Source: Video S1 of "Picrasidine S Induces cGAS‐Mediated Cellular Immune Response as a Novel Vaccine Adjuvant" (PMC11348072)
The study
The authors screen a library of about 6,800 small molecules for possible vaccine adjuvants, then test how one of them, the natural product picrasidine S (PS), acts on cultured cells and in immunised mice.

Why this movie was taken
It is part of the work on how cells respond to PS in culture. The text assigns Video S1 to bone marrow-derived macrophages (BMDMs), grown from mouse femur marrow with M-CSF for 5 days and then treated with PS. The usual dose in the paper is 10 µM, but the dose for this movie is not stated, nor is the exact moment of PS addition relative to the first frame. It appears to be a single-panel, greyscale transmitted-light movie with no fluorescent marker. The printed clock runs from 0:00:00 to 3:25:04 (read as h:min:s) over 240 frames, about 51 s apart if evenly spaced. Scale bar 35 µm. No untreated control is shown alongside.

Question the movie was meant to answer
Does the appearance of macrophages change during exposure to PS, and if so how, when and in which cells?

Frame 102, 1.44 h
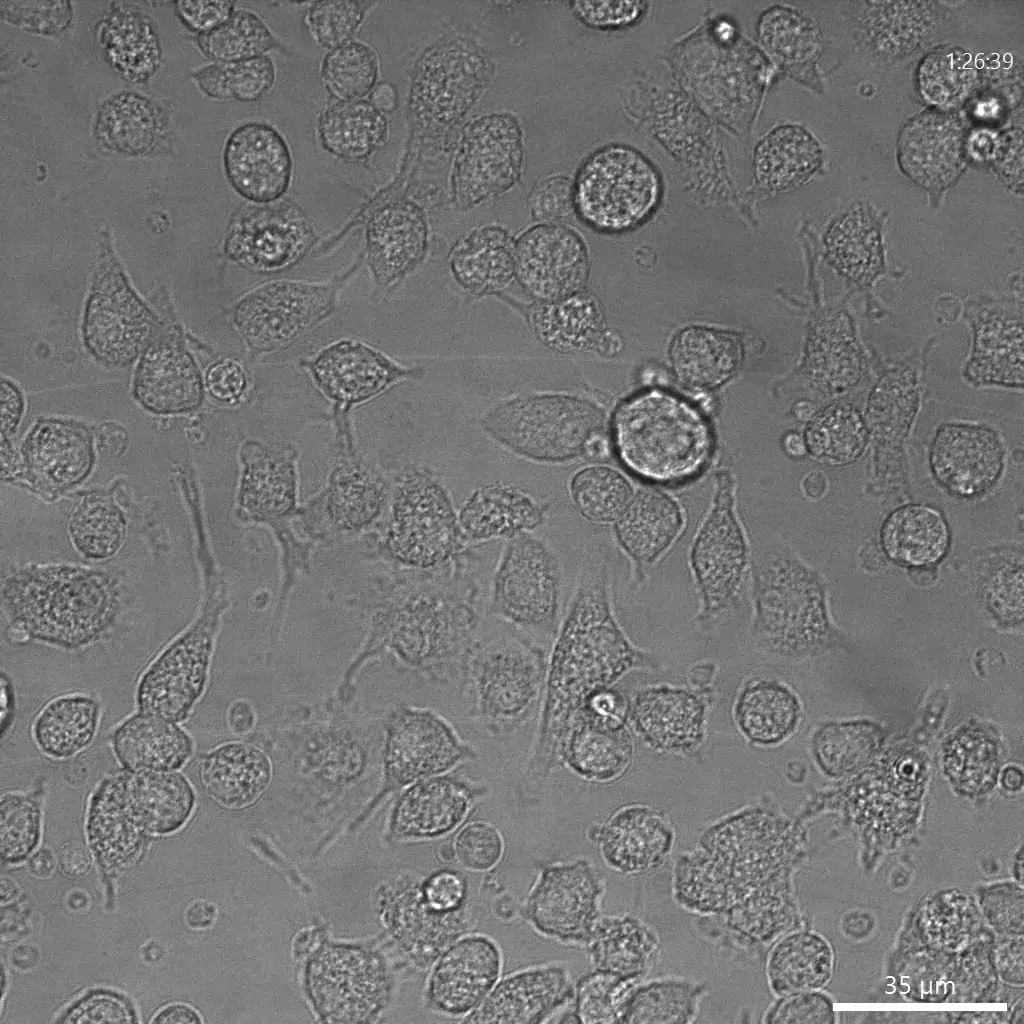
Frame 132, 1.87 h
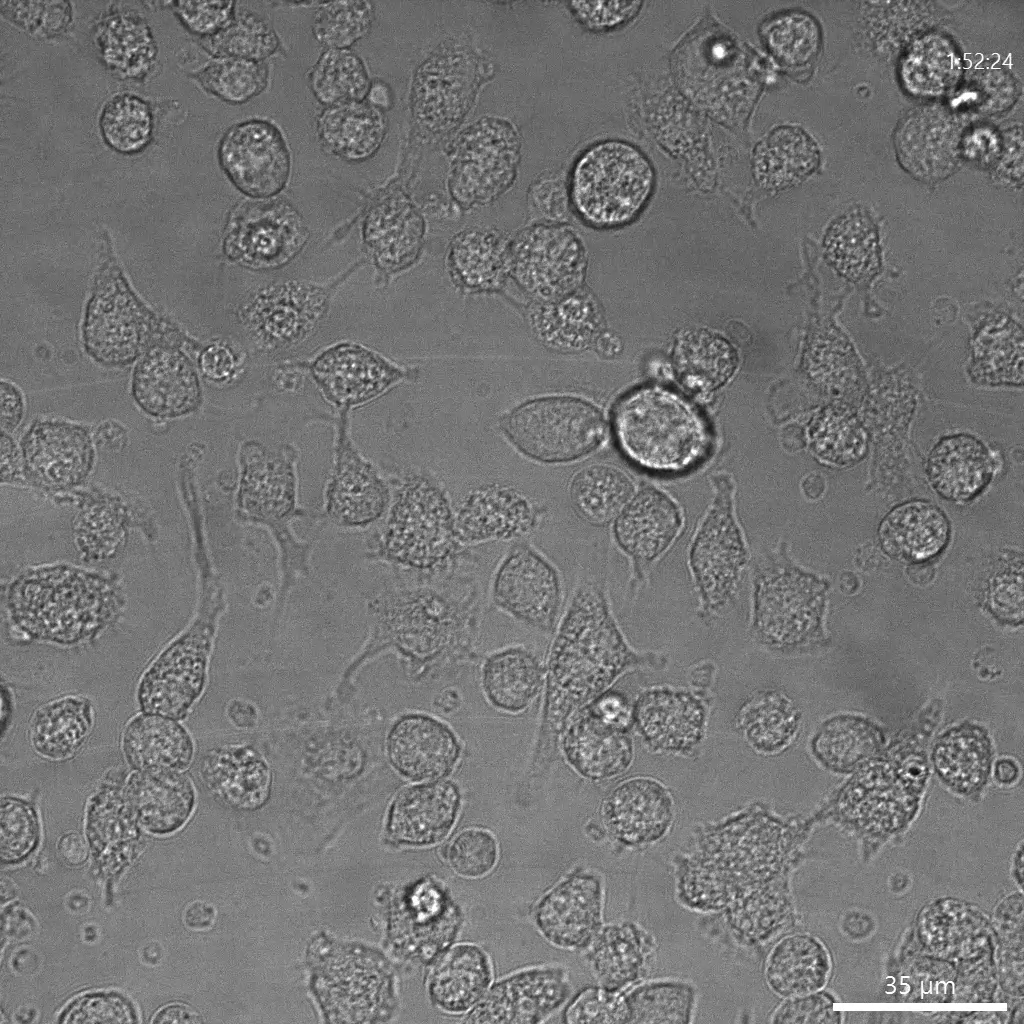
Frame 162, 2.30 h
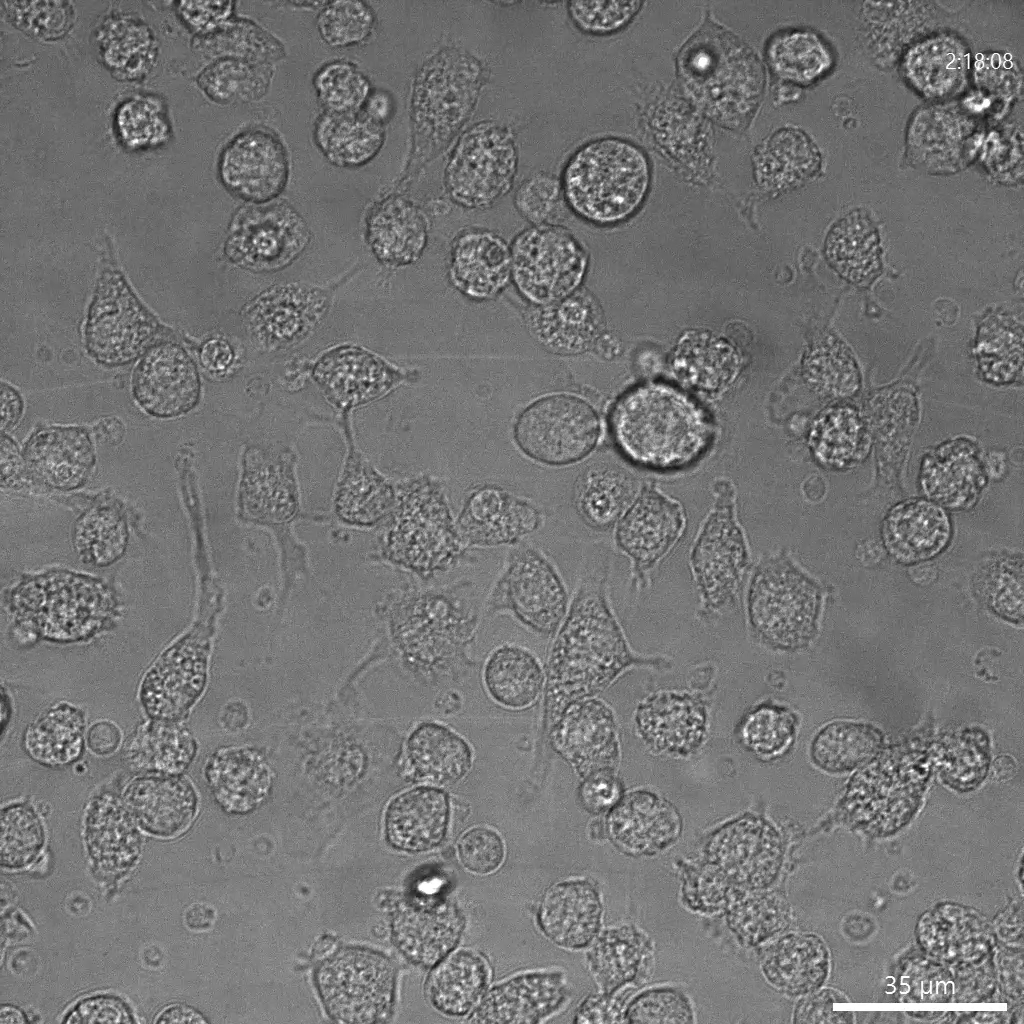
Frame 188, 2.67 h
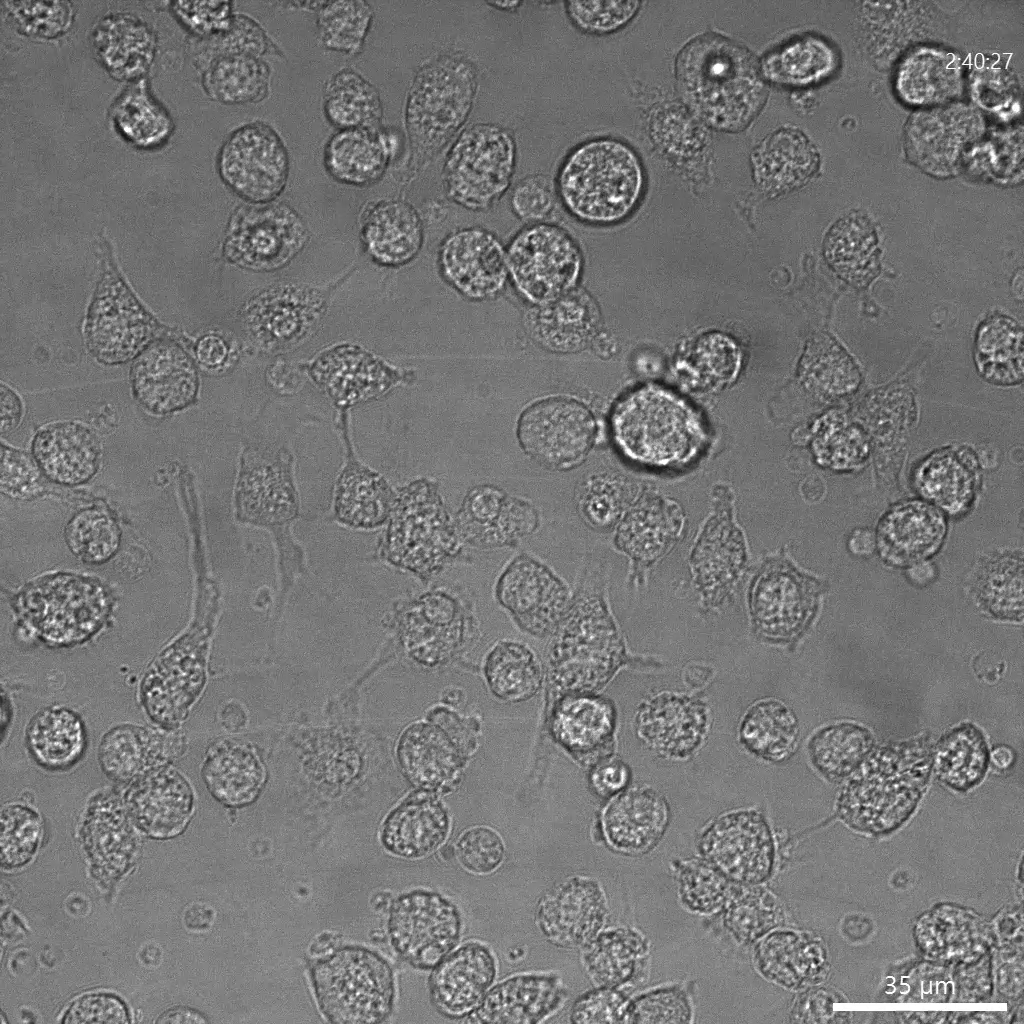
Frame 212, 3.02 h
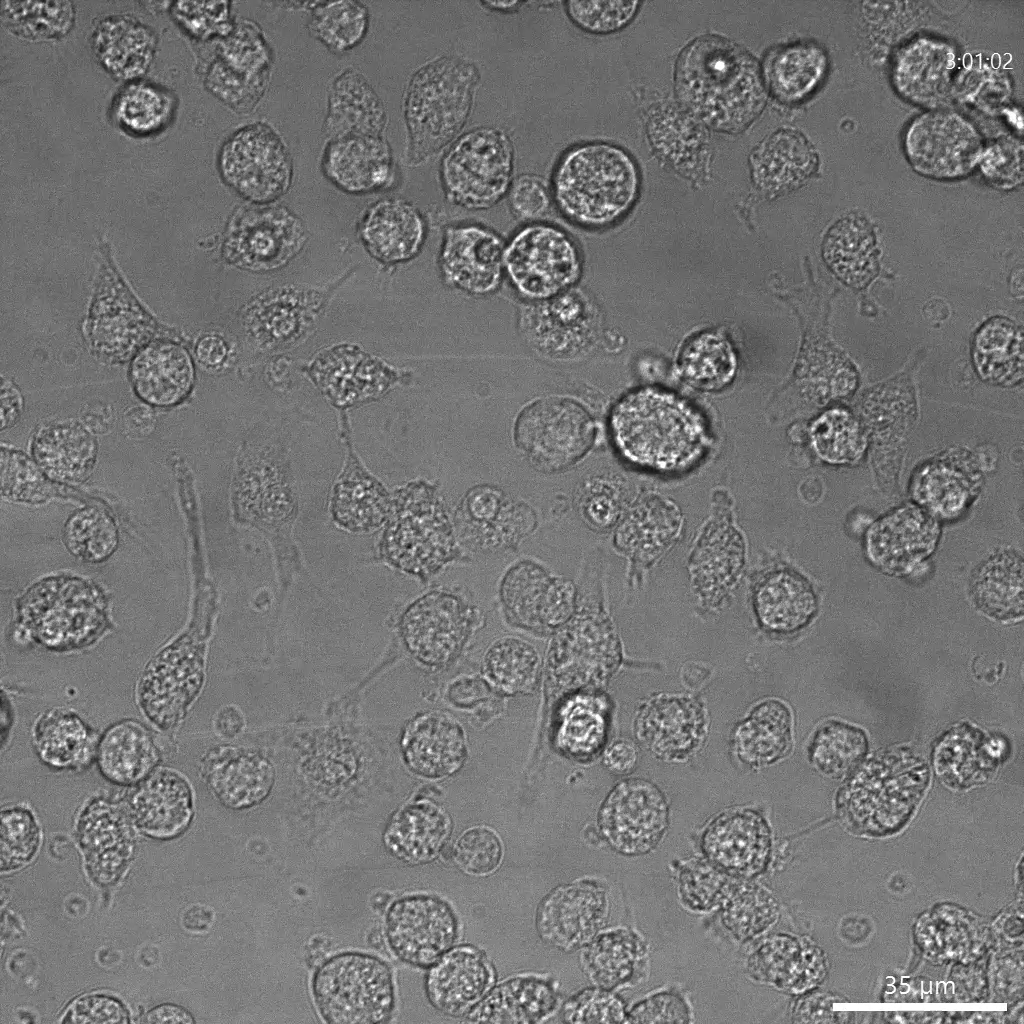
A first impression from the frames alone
A small motile cell uses rounded macrophages as its substrate and repeatedly switches between a compact refractile and a flat pale state. Seen: it stretches and compacts on one host (about 1.66-2.25 h), elongates across the next rounded cell (2.43 h), bridges onward (2.53 h), goes flat and pale (2.63-2.92 h) and is compact and bright again by about 3.2 h. Established: debris does not cycle through polarised shapes while travelling; leukocytes can crawl on other cells. Inference: a residual neutrophil, monocyte or lymphocyte from the marrow, still fully motile in the medium in which macrophages retract. If so, the stimulus does not block actin generally, and the retraction would be specific to cell type or adhesion mode.

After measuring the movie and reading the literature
One small cell crawls over rounded-up macrophages
While macrophages in a dish treated with a plant compound pull in and round up, one small unidentified cell of about 7 µm starts to crawl after some 1.5 h, crosses over two rounded macrophages and a gap, and so can still change shape and move.

What cannot be tested comes first. The movie has no nuclear dye, no markers, no untreated control, no stated dose and no stated time of adding picrasidine S (PS). Cell type, and any effect of the drug on this cell, are therefore open.

What is seen is one cell doing something striking. Among macrophages that shrink and round up, a pale round body about 7 µm across sits on the edge of a spread macrophage, moving a net 2.9 µm in 72 minutes. After about frame 113 it stretches, bends and compacts in place. From frame 166 it crosses a second rounded macrophage and runs onto a third, covering 33 µm net by hand and 30 µm by automatic segmentation in 12 minutes, about 3 µm/min, with a thin tail behind. The macrophages beneath moved less than 2 µm, though template tracking was poor while the crawler covered two of them, so this also rests on the eye. Debris or passive carriage does not fit those shapes and that path.

Two one-frame brightness changes are the weak joins. At frames 182-183 a pale body appears where the bright one vanishes, at a site empty in frames 162-174. At frames 220-221 the pale body brightens between two further macrophages. I accept one identity. The change is probably mostly height relative to focus (inference), and there is only one clear cycle in the travelling part, not repeated switching.

The count limits the claim. Of 7 small persistent bodies inspected, 1 crosses several cells, 1 makes a short ambiguous shift, 3 stay still and 2 could not be judged. The other movie is of PS-treated HeLa cells and tests nothing.

So the observation stands for one cell. That it is a leukocyte left from the marrow is likely but inferred; a ring seen inside it also occurs in inert refractile spheres, so it is no nuclear sign. The first reader's larger inference, that macrophage retraction is specific to cell type or adhesion mode, is not shown. One cell moving means only that motility is not abolished in every cell, provided PS was present.

The paper cites this video for dying cells with membrane rupture. Fig 7E shows the same field without marking the crawler, and the supplement adds nothing. The nearest opened work is CD8 T cells crawling on and under astrocytes with flattened, tailed and round forms (PMC8100528). What remains new is a single case in this setting: an ordinary bystander, useful as a reminder that such cultures are not uniform.

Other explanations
1. Debris or dead cell moved by flow (about 4%). For: bright loose spheres drift here (f4-36). Against: elongation, tail, path bound to cell contacts, stationary neighbours.
2. Passive transport by macrophages (about 4%). For: the second small body may be moved this way, and hosts 2-3 have poor template correlation. Against: hosts under the crawler moved 0-1.9 µm during the 33 µm run.
3. Two bodies wrongly joined (about 5%). Weak joins f182-183 and f220-221, and the faint stretch f46-64. Against: landing site empty in f162-174, pale body appears where the bright one vanishes, and it is the pale one that brightens; body visible through f42-67. A wrong join would not remove the f166-182 run.
4. Small monocyte, macrophage or daughter cell rather than neutrophil or lymphocyte (about 30% within the live-cell reading; untested).
5. Crawling set off by PS or by the host rounding, rather than merely spared (about 10%). For: still for 72 min, then active as the host rounds. Against: n = 1, no control, other small bodies on rounding macrophages stay still (for example x=720,y=40).

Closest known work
Nearest, opened (passages): PMC8100528, human CD8 T cells on astrocytes and neurons; 'scanning' cells are flattened with an elongated uropod and crawl on top of and underneath astrocytes, others are round, poking or dancing. Same: a small cell using other cells as substrate and changing shape. Differs: identified T cells, deliberate co-culture, no drug, hosts not rounding.
PMC12229712, opened: live neutrophils engulfed by macrophages, including BMDMs. Differs: uptake, not crossing.
PMC9299442, opened: BMDM dishes; the passages found say nothing on residual neutrophils.
PMC12319546, abstract only: T cells and BMDMs in spheroids.
What is left as new: only that one such crawler is seen in a PS-treated BMDM dish. Ten searches found no such report.

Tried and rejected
Drift or splicing as the cause: hosts and static disc stay put in f164-180. First batch run returned no output, redone as a check. Ring-shaped nucleus as a neutrophil sign: rejected, drifting refractile spheres show the same ring (f4-32). Activity map as a crawler detector: failed, macrophage texture gives equal signal, so its blank result in Video S2 counts for nothing. Video S2 as a negative control: rejected, other cell type and also treated. Second small body as a full repeat: rejected, short shift with a deforming host. Path speeds below about 0.4 µm/min are within picking and wobble error.

